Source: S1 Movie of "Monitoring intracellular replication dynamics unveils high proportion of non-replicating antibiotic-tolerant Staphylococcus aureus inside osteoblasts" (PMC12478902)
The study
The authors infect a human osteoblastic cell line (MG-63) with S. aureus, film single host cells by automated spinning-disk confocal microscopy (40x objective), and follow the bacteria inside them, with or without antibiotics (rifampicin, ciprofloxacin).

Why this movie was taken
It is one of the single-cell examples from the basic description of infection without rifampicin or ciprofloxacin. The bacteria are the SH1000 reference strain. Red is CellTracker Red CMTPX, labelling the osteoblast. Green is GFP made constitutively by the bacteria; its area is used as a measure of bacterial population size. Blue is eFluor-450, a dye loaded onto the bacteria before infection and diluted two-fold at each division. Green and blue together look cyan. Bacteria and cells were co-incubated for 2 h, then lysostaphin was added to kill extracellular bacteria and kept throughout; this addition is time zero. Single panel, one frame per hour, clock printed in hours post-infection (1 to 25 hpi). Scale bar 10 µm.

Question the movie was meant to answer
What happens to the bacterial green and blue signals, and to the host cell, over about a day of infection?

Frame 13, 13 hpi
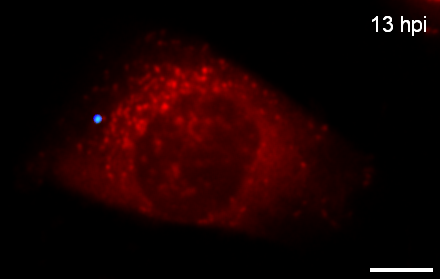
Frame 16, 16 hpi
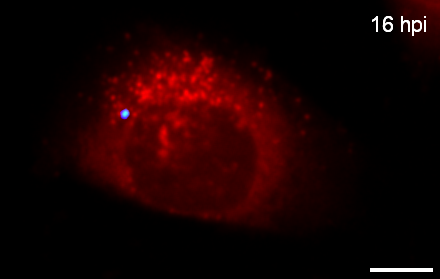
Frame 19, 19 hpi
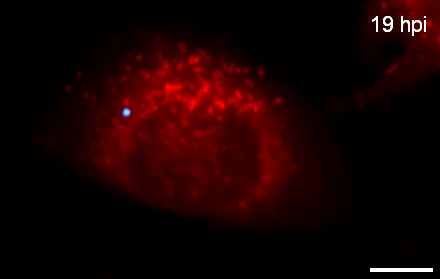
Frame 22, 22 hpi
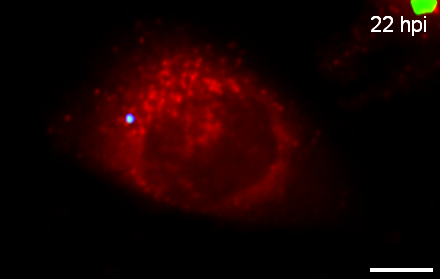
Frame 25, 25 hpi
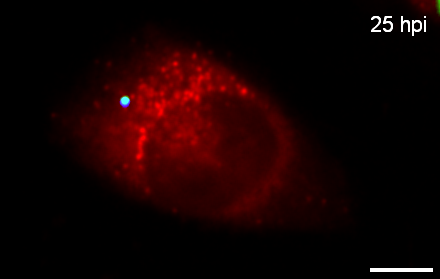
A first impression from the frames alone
A dye-bright bacterium appears to sit in or over a dye-poor bacterial mass in one neighbouring host cell, then is lost from view. Seen: at 20 hpi a GFP-bright mass about 3 µm across has a core strong in both GFP and eFluor-450, inside a GFP rim with little dye. At 21 hpi the mass is almost dye-free in this display, and at 22 hpi a GFP-bright mass of about 4 µm shows no visible dye. Established: division halves dye per bacterium but conserves total dye, so division alone cannot remove such a core in an hour or two without large growth. Inference: an undivided bacterium may have shared the host, perhaps even the compartment, with dividing siblings before moving off or out of focus. It might instead have lost its dye abruptly, for example through lysis. If so, growth and arrest could coexist in one host cell, which would point to the bacterium or its compartment rather than the whole host cell as the deciding factor.

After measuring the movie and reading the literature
Dye fades in a neighbouring bacterial cluster
A bacterial cluster at the edge of the movie loses its blue division-tracking dye within two hours, as growing clusters do in two of the paper's other movies, but the cropped view cannot rule out a non-dividing bacterium that moved out of sight.

The tests that would settle this cannot be run: the raw uncropped channels, unclipped dye totals and z-stacks are not available. What follows rests on one event at a frame edge.

The observation is real. At 20 hpi a GFP-bright mass with a dye-bright core enters the corner; at 21 hpi a faint blue patch remains, and at 22 hpi none. Blue area falls from 2.77 to 0.20 to 0 µm² while visible green is 6.5, 9.1 and 8.4 µm², always cut or overlapped. The focal bacterium keeps its dye over the same frames, so the blue channel did not fail.

The reader argued that division cannot remove such a core so quickly because total dye is conserved. The display does not conserve it. Blue has only about 18 steps here, and the first hour's loss is at least 1.8-fold. In broth, dye halves about every 28 minutes. The growth rate in this cell is not measured.

Two of two whole clusters with an isolated, dye-positive start pass through the same sequence: S6 at 9-11 hpi and S5 at 6-8 hpi. S4 is similar but confounded by an overlapping dyed bacterium. Neither clean match is SH1000; S3, the SH1000 fast example, could not be tested because its dividing bacterium had no visible dye.

Several measurements go against dilution. Visible green grows 1.4-fold and then not at all, against about 2.4- and 2.9-fold in S6 and S5 in the hour their dye vanished. The S1 core is more saturated than the S6 remnant. S5's blue is binary in the frames checked, so it cannot show graded fading. And dyed bacteria can drop out for a frame: two in S3 are undetected in blue at 14 hpi and return at 15, and two in S5 show inside a green mass at 15 hpi only. So an undivided passenger that left the plane remains possible.

I favour early replication with dye dilution at about 65%. A non-dividing passenger gets about 17%, and a different slice or different cluster about 15%. Seen: the dye loss. Not tested: its cause, compartment, or what decides growth.

The wider idea, growth and arrest in one host cell, is already in the paper: 63.71% of cells with fast-replicating SH1000 also held dye-retaining bacteria (Fig 1F-G). This edge cell adds no evidence for it. S3, S5, S7 and S14 Figs were not opened, as no calls remain.

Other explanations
(1) An undivided dye-bright bacterium in or over the mass that moved or left focus: about 17%. For: core size is about that of a single dyed spot; coexistence is common in the paper; in S5 two blue spots appear inside a green mass at 15 hpi only, absent at 14 and 16 hpi; in S3 two dyed non-dividers are undetected in blue at 14 hpi and back at 15. So such spots can appear and vanish within an hour. Against: a residual patch stays within the S1 mass at 21 hpi and no separate spot appears in the visible corner. In S4 a dyed spot stayed visible in 4 of 4 frames from 3 to 6 hpi. (2) A different slice of a stable mixed cluster, or different clusters at 20 and 21-22 hpi: about 15%. For: hourly frames, edge crop, 5 µm shift. Against: GFP stays saturated and the outline is similar at 20-21 hpi. (3) Lysis with abrupt dye loss: about 2%, untested. (4) Global blue artefact or bleaching: about 1%, focal spot stable.

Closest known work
Nearest: PMC12478902 (the source, opened): reports both dye dilution during replication and same-host coexistence of dividing and dye-retaining bacteria, with counts. Left as new: only this unmentioned edge cluster, and the untested idea of sharing one compartment. PMC6299164 (opened, passages only): eFluor-670 with GFP S. aureus in macrophages, dye-negative bacteria read as having replicated; different dye and host. PMC7198484 (opened, passages only): GFP dilution shows non-dividing intracellular SH1000 under antibiotics; different setting. PMC9684519 (abstract in search only, not opened): isolate profiling of intracellular replication.

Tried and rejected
Global blue drop: rejected, focal spot stable. Missed blue spot in the visible corner: none found; the first detector failed on the frame-20 object and was discarded. Whole-frame display levels were contaminated by clock text and re-read in text-free boxes. Conservation of dye as an argument against dilution: rejected, displayed blue is clipped at both ends. My own earlier claim that true non-dividers stay compact and saturated for hours: withdrawn as a general rule, because spots in S3 and S5 drop out for single frames.

